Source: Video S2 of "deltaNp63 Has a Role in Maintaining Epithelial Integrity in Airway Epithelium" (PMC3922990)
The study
The authors use VA10, a human bronchial epithelial cell line with basal cell characteristics, and silence p63 with lentiviral shRNA to test what p63 does in bronchial epithelial cells, including in proliferation, migration, wound repair and differentiation.

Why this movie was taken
It is the control in a wound healing assay. The cells are VA10 Scr, which received a scrambled hairpin; a separate movie shows p63-knockdown cells. Cells were grown to confluence in a chamber slide and the monolayer was scratched with a P200 pipette tip. Live imaging was on a Leica inverted microscope with an incubation chamber. The movie is a single greyscale transmitted-light view with no fluorescent marker; the scratch runs horizontally across the field. The methods give 2 min between images, but the file has about 438 distinct frames, so the interval per frame is unsure; use the printed clock (apparently h:min:s, 00:00:00 to 09:01:39). No scale bar is visible in the frames supplied.

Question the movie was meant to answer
How do control bronchial epithelial cells respond to a scratch wound, and over what time course does the wound area change, if it does?

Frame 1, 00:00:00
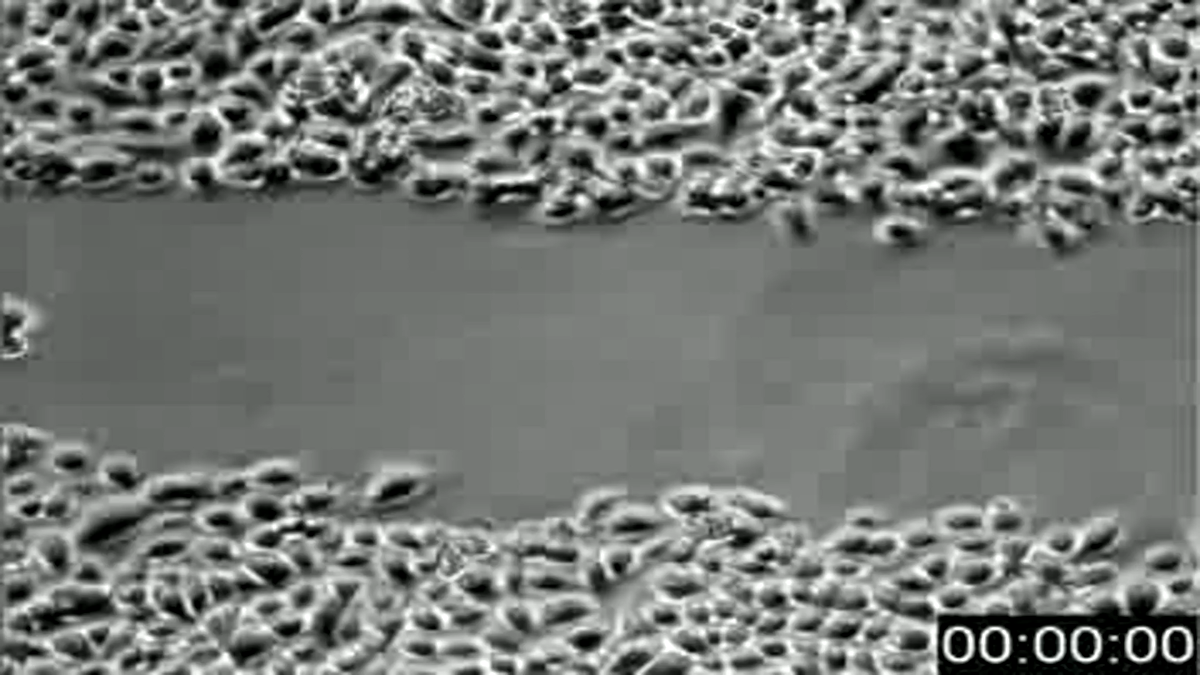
VA10 cells, a human bronchial line with basal-cell character, form a crowded sheet in which each cell is held by cell-cell junctions and anchored to the substrate. In the airway, basal cells sit on the basement membrane and serve as progenitors; after injury they spread and migrate over exposed matrix, and later divide to restore cell number. In other epithelia, losing neighbours triggers calcium and ERK signalling and Rac-driven lamellipodia at the free edge, while followers are pulled along through cadherin junctions. These cells carry a scrambled hairpin, so p63 should be intact, and their response is the baseline for judging the knockdown.

Here the sheet has just lost a strip of cells, leaving two facing margins across an essentially bare gap, with only one small clump of cells or remnants stranded in it. Behind both margins the cells remain tightly packed and small. The edge cells are compact and bright-rimmed, some jutting out or barely attached, and the close-up shows no broad lamellipodia, although very thin ones could be missed at this contrast and compression. The margins therefore look torn but not yet polarised toward the gap. Granular, bright clusters near them are probably damaged or piled-up cells.

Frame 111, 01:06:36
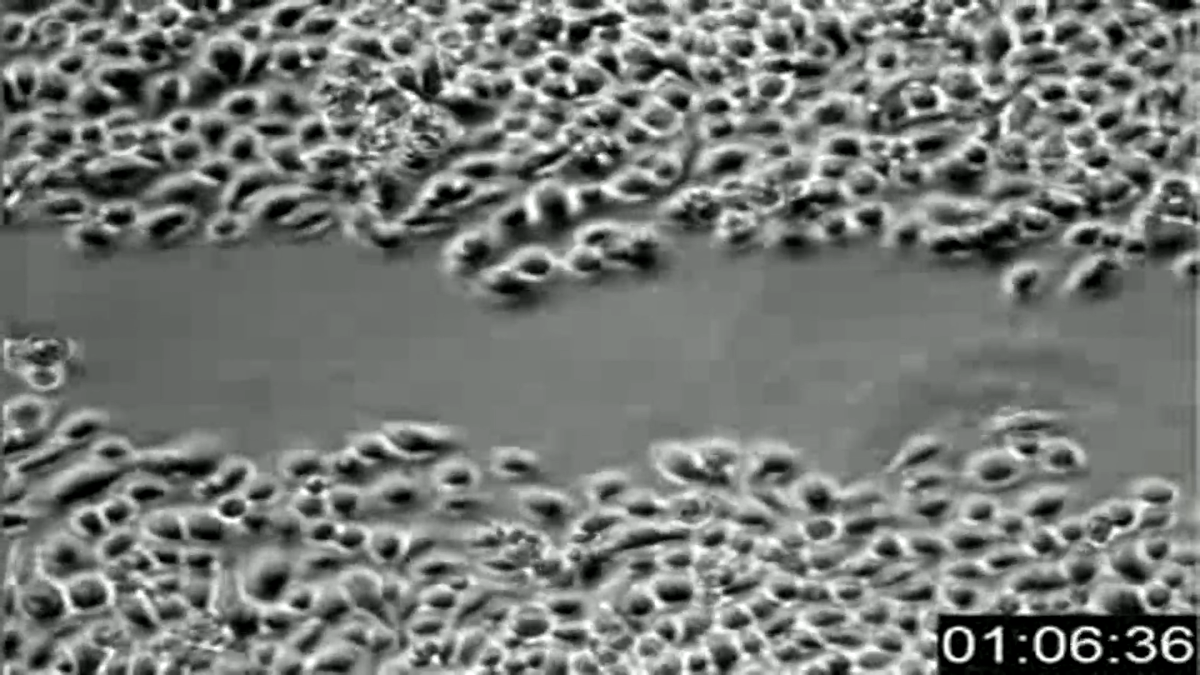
The VA10 sheet has begun to close the wound by collective migration. Both margins move inward while fixed specks on the bare substrate stay put, which rules out drift, and by 01:06 the bare area is about a third smaller, with the upper margin leading where it bulges. There is no clear lag: the gap already narrows by about 4% in the first 10 minutes, only slightly slower than later. Edge cells therefore seem to have been ready to crawl when filming began, perhaps because some time had passed since the scratch, though lamellipodia remain unresolved.

The bulge is a group of edge cells that moves out together, most clearly after about 40 minutes, so these cells probably keep their junctions while pulling on the substrate. Behind it, cells stretch and space out, and rows well behind both margins also shift toward the wound, by roughly half to two thirds as much as the edge, so followers move too. Spreading and migration explain this better than division, which could add little area in an hour. One upper-edge cell rounds up by about 25 minutes, stays round until about 46 minutes, then partly flattens without clearly dividing; delayed mitosis, poor attachment or damage are all possible.

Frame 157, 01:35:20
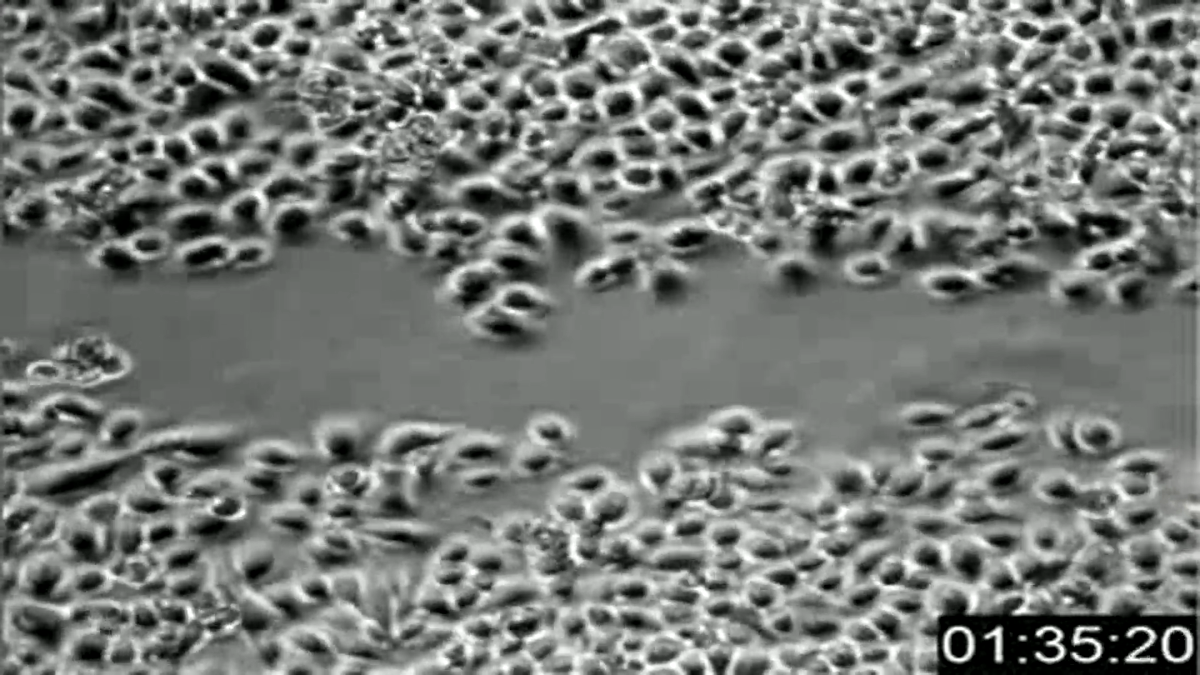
The sheet keeps closing at a fairly steady pace: both margins move inward with no obvious pause, and by 01:35 about half of the original bare area is covered. The advance is becoming less uniform. The upper bulge resolves into a narrow finger, with a few cells pushing farther out while the neighbours beside them lag and a cleft opens between the two groups. This tempers the earlier idea that edge cells keep their junctions: some contacts probably stretch or break as cells pull on the substrate, though flat lamellae too faint to resolve could still connect them.

Many edge cells also slide along the wound, most consistently at the upper margin and only patchily at the lower one, and the stranded clump moves the same way as it extends. The finger does not share this shift and marks on the substrate stay still, so stage drift cannot explain it; local differences in traction probably contribute.

At the upper edge, a round cell lengthens at about 01:19 and becomes a pair of small touching bodies by 01:20. They stay paired for about ten minutes, so this is probably a division, though fragmentation is possible. One such event would contribute little to closure.

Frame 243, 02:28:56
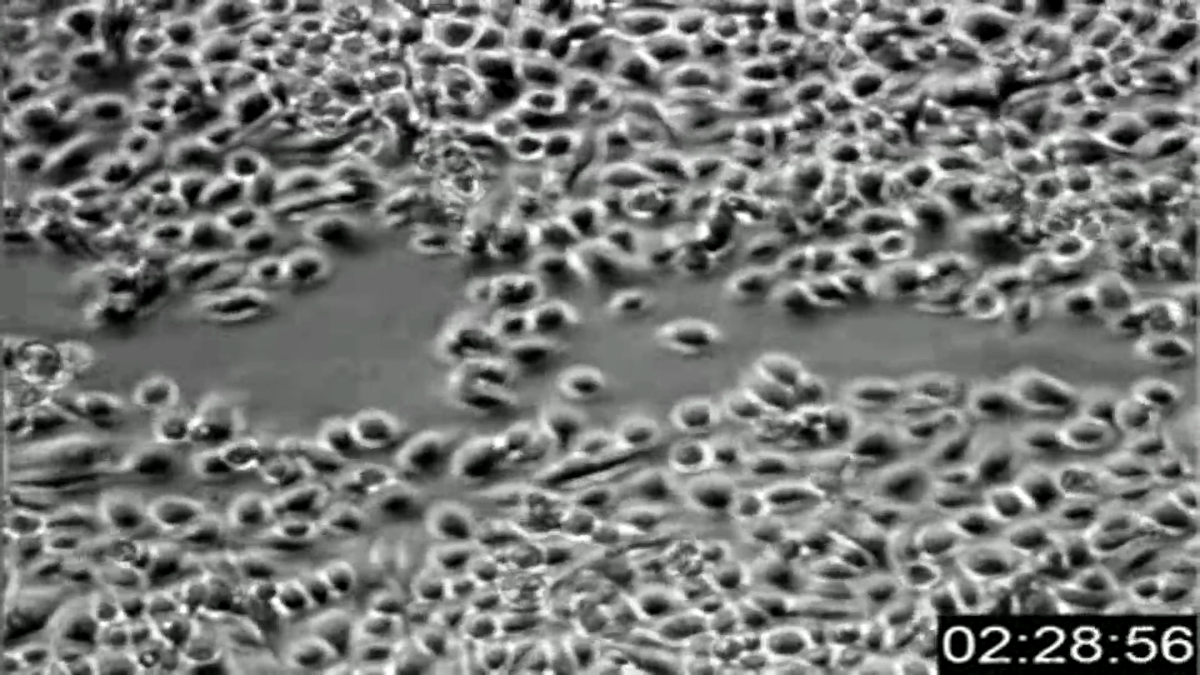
The VA10 cells keep closing the wound, now with a mix of collective and looser, more individual movement, and by 02:29 only about a quarter of the original bare area is left. The finger from the upper sheet stretches into a loose chain and nearly spans the gap, leaving only a narrow strip before the opposing cells. Its spaced cell bodies suggest that followers are under tension, though unresolved lamellae may still connect them.

One cell leaves the lower edge by about 02:02 and another elongates and leaves the upper edge by about 02:19; both move into the gap, so cells on either side can move ahead without an obvious leader group. This weakens the idea of purely sheet-like advance, and basal-type cells probably loosen junctions as traction rises.

Closure is uneven: on the far side of the finger the wound narrows to a thin ribbon and loses nearly 60% of its area in this interval, while the pocket on the other side loses only about a quarter, its upper margin lagging. Some lower-sheet cells lie stretched along the wound, probably from lateral pulling. The opposing sheets have not visibly merged.

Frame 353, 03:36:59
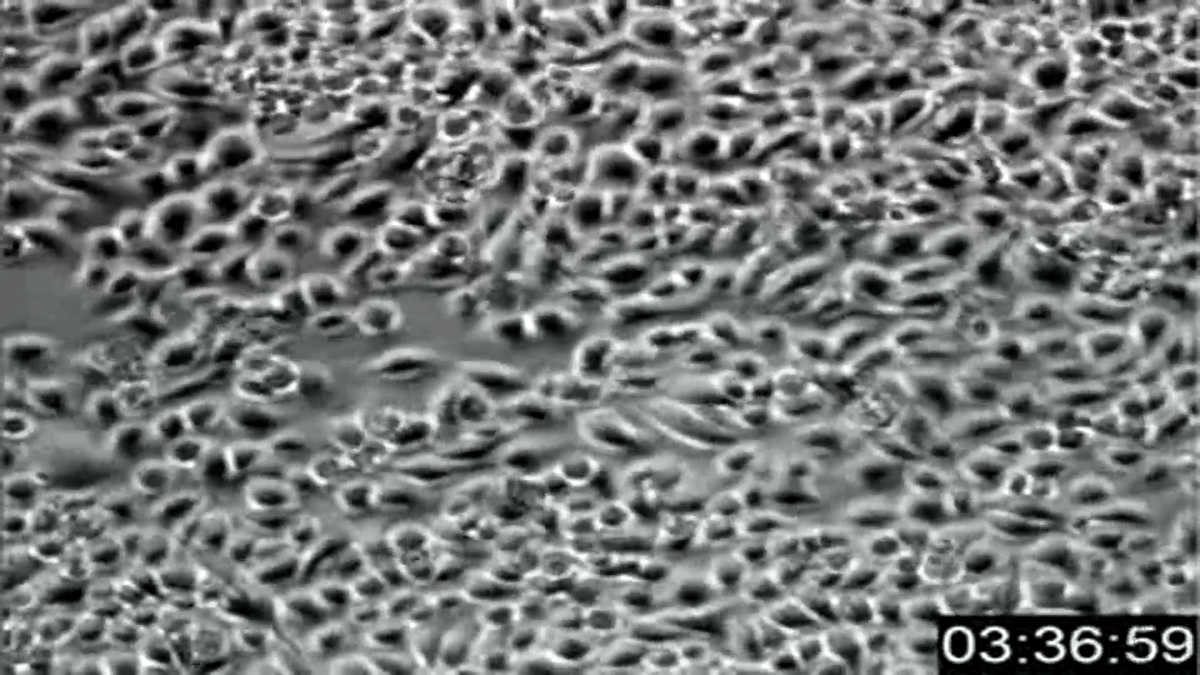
The VA10 sheet moves from advancing to joining, and by 03:37 less than a tenth of the original wound is still bare. By about 02:40 the finger reaches the opposing cells, splitting the gap into two pockets. The narrower pocket then fills from its far end back toward the finger, and by about 03:26 the two sides are nearly continuous there. This zipper-like order probably reflects short distances, with cells meeting and forming new cadherin contacts, though junctions cannot be seen.

The first bridge is not stable: between about 03:14 and 03:26 space opens behind its cells, which now lie with the lower sheet, as if they had swapped neighbours under tension. The lagging pocket now shrinks quickly too, as the upper margin, elongated cells and the formerly stranded clump move into it, leaving small openings.

Cells near the seam lie stretched along it, and slight spaces appear within the lower sheet. Some cells do divide during closure: in the lower sheet behind the seam, a cell swells into a round body and splits at about 03:04 into two facing daughters that then flatten, and a round cell at the pocket's upper edge probably divides at about 03:17. A few divisions add little area, so spreading and rearrangement remain the likelier source of cover.

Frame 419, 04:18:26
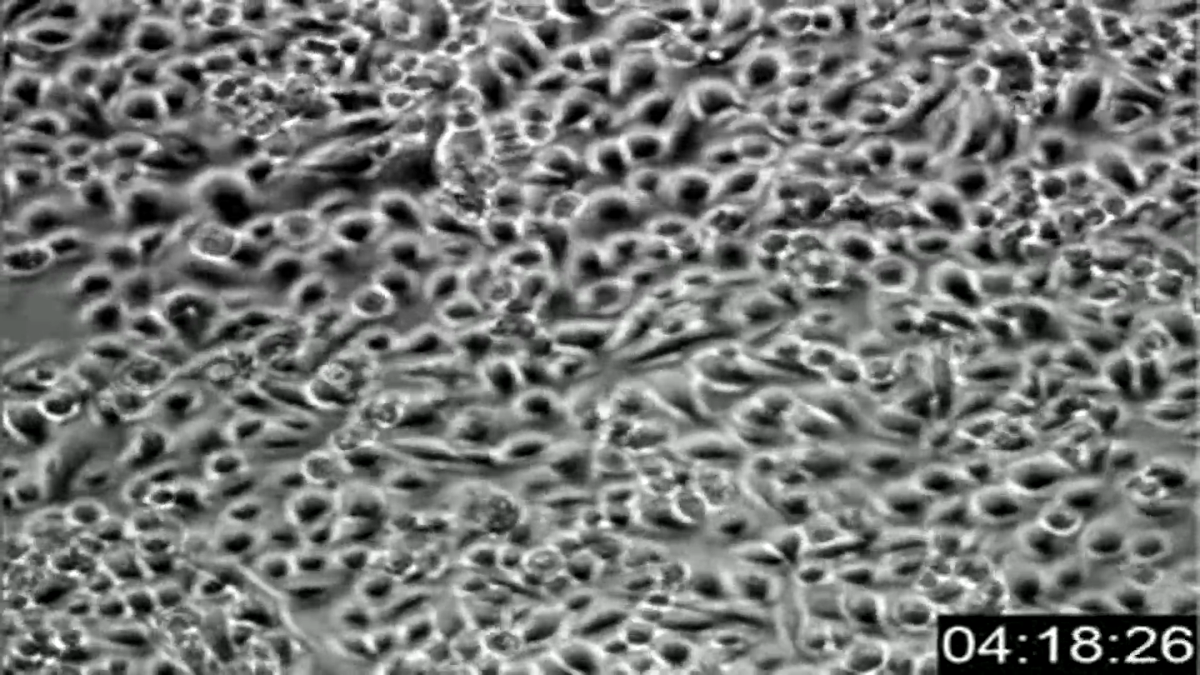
The VA10 sheet becomes nearly continuous across the old wound, and the cells turn from covering bare substrate to rearranging within the joined sheet. The pocket beside the former finger shrinks from both sides, breaks into small openings and is essentially filled by about 04:04 to 04:12. The opening at the field's end shrinks much less, so closure is not complete.

Cells do not stop once they meet: neighbours still change position, and near the last closure point several lie stretched obliquely, converging toward one spot. That probably reflects residual tension across the new seam. In other epithelia, contact suppresses lamellipodia and builds cadherin junctions, but neither can be resolved here. A small flat space also appears in the region joined earlier, suggesting that cover there is still thin or unstable.

Near it, a cell rounds up by about 03:51, stays round for over ten minutes, and a granular cluster occupies the area by 04:18; mitosis, detachment or death are all possible. Migration and spreading still best explain closure.

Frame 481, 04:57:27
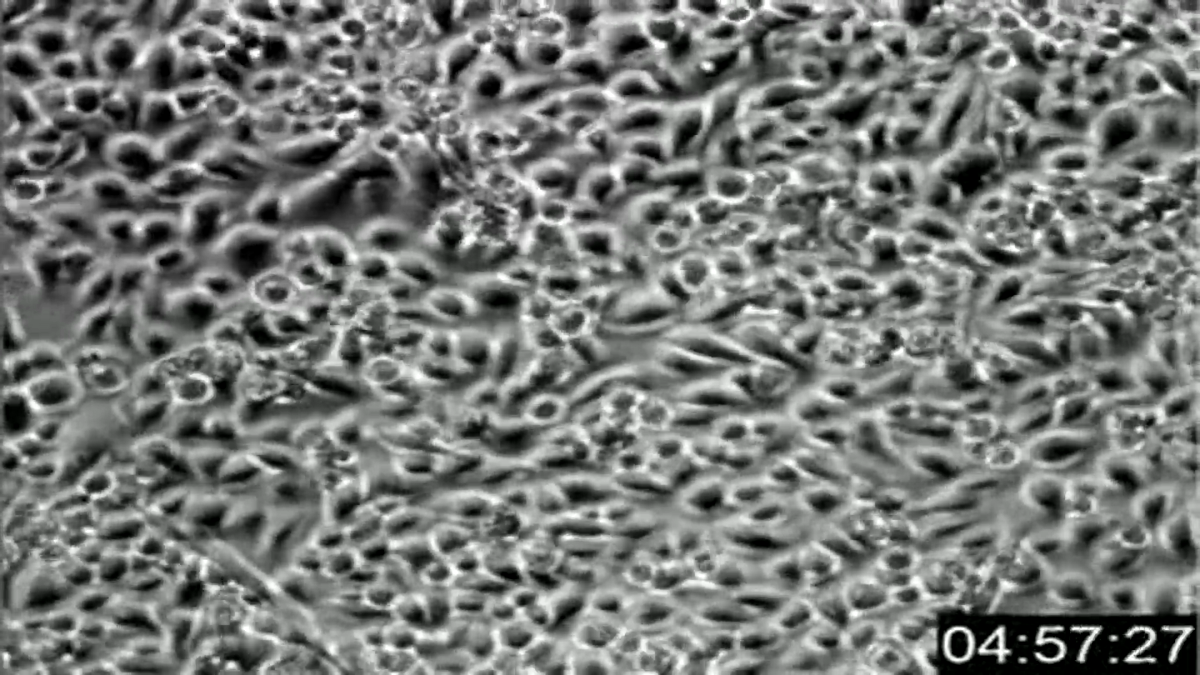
The VA10 cells are now mainly remodelling a joined sheet. Apart from a shrinking opening at the field's end, where cells press in from both sides, the old wound is hard to trace by cell packing. Bodies still shift and exchange neighbours after contact, so motility outlasts the loss of free edge. The oblique cells that converged at the last closure point lose that focus and lie more parallel, suggesting that local seam tension relaxes or spreads; similar fans elsewhere suggest uneven traction across the sheet.

In the upper sheet, the granular cluster keeps moving toward the former wound and cells near it remain broad and stretched, consistent with followers still being pulled forward. Small flat spaces persist, so cover remains uneven.

Near the seam, two touching round cells appear by about 04:24 and stay paired for over ten minutes. They are not daughters of one cell: one is already round by 04:20, and its darker, unrounded neighbour swings alongside and rounds up at about 04:23. Loosened attachment or entry into mitosis could round both, but neither is seen to divide while they are paired.

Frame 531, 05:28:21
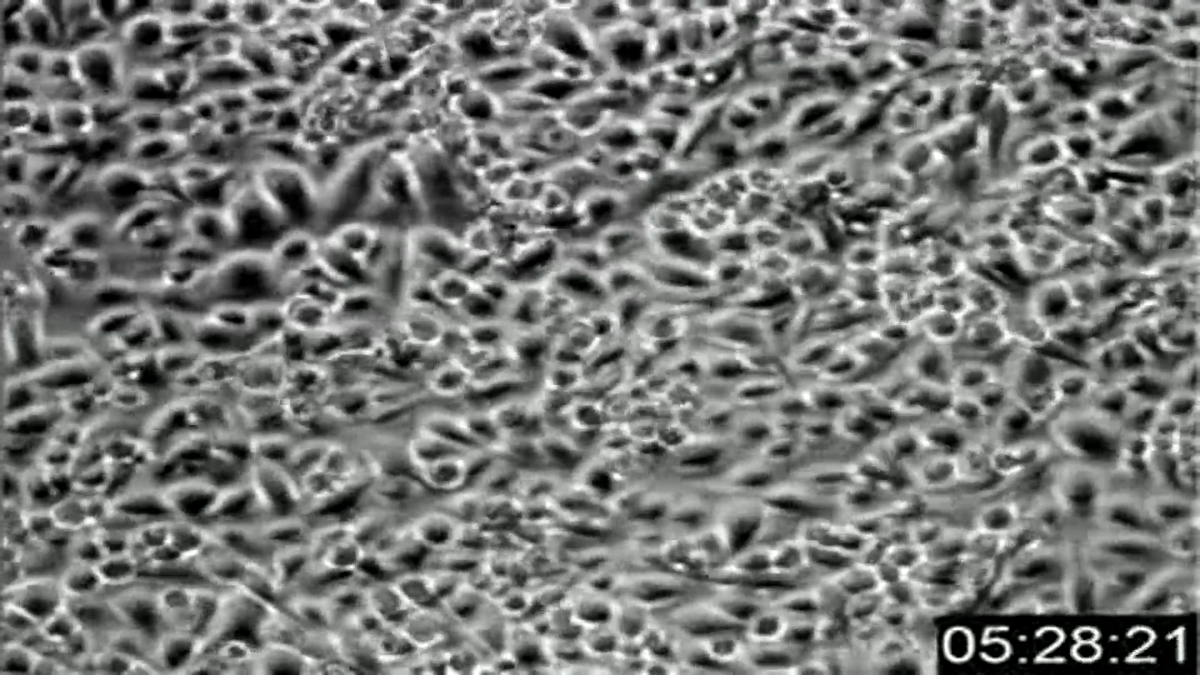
The VA10 cells keep remodelling the joined sheet, and tension from closure seems to be easing unevenly. The long, parallel cells over the last closure point shorten into compact bodies, mostly after about 05:12, supporting the earlier idea that tension there relaxes or spreads. In the upper sheet behind the old margin, by contrast, broad cells remain stretched toward the former wound, beside the granular cluster that has inched the same way and stays distinct.

Cells fan out in small groups near these stretched cells and in the lower sheet, showing local rearrangement rather than one shared direction. A straight band also appears below the stretched cells by 05:22, perhaps an extended cell under pull, though its regularity could be partly an image-processing effect.

The end opening has narrowed but is not clearly sealed, and flat patches remain. One rounded cell stays round for the whole half hour without visibly dividing; prolonged mitosis or weak attachment are possible.

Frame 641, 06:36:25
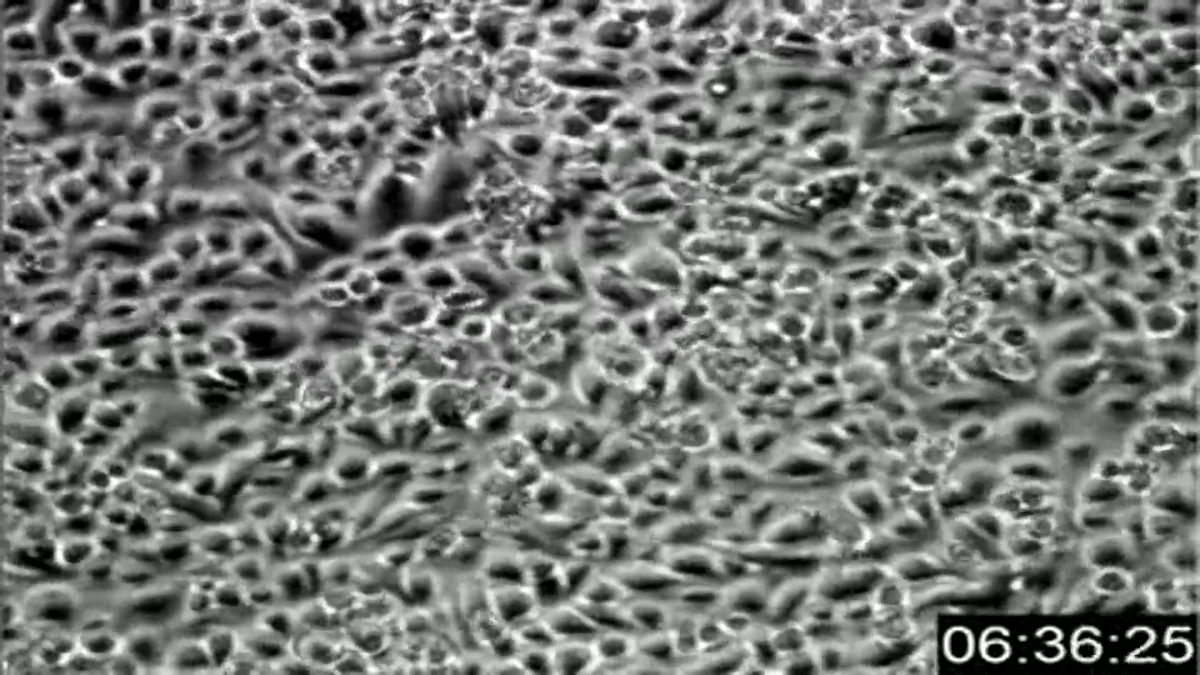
The VA10 sheet is relaxing and evening out its packing, now even in the upper sheet, where cells had stayed stretched. The row of broad cells behind the old margin narrows into slanted, parallel cells by about 05:51. It then gives way to compact bodies, from the field's end inward, until mainly two broad cells remain beside the granular cluster. Lower pull from the wound probably lets cells shorten while neighbours crowd in. The cluster fits this: it barely moves, so its earlier advance has stalled.

Compact cells also replace most of the flat strip at the field's end near this row by about 06:13. The straight band tilts, shortens and is gone by 05:51, as expected for a transiently stretched cell. Other thin patches persist or appear in the lower sheet, so cells are still redistributing.

Just below the cluster, a cell rounds up by about 05:28 and at 05:34 splits into two bodies that move apart by 05:37, most likely a division, so some cells enter mitosis in the closed sheet. A touching pair at 06:24 to 06:36 could also be daughters, but no parent was seen dividing.

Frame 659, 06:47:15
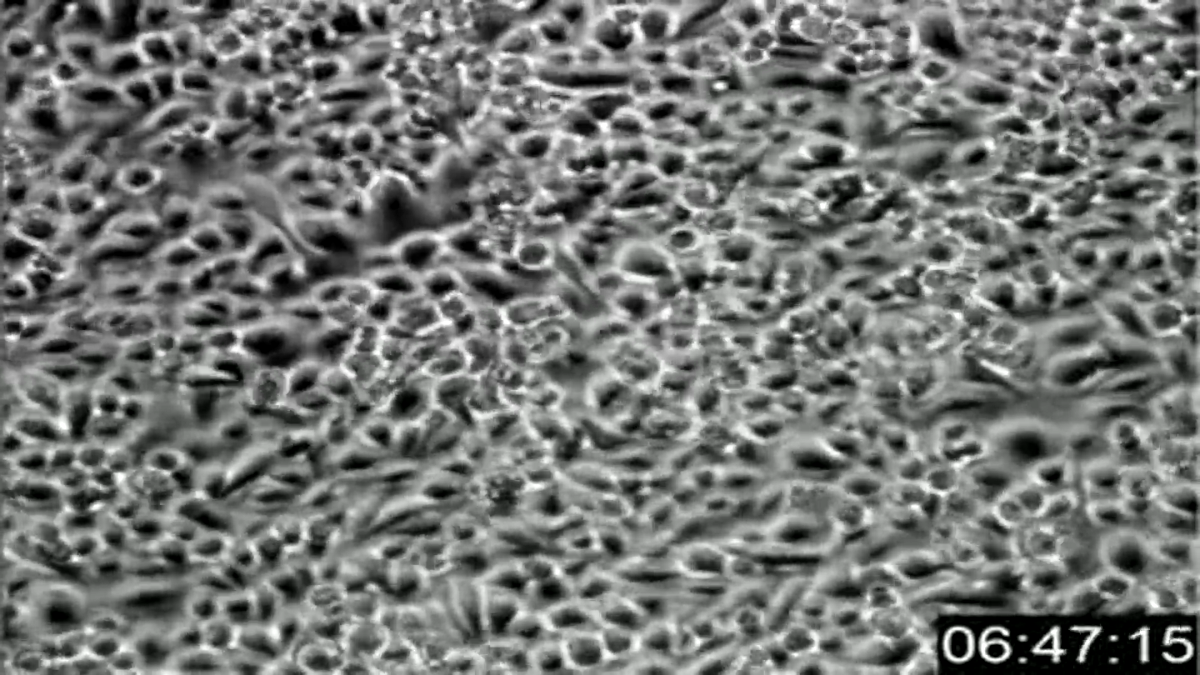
The VA10 cells keep redistributing within the closed sheet, so its packing is not evening out in one direction, as the last note implied. Along the old wound below the granular cluster, cells crowd into compact, bright-rimmed bodies. Near the opposite end of the field, a flat patch widens from about 06:38 and cells beside it lie stretched along it. Local crowding may draw cover from elsewhere, but no direct flow links these two areas. Cells there are probably thinly spread, although a small gap cannot be excluded.

Of the two broad cells beside the cluster, one stays prominent while the other fades and narrows, continuing the slow relaxation. Just below the cluster, a cell rounds up by about 06:41 to 06:43 and stays round; mitotic entry or loosened attachment are possible. The earlier touching pair loses its crisp outlines by about 06:46, as daughters re-spreading would, but this does not prove division.

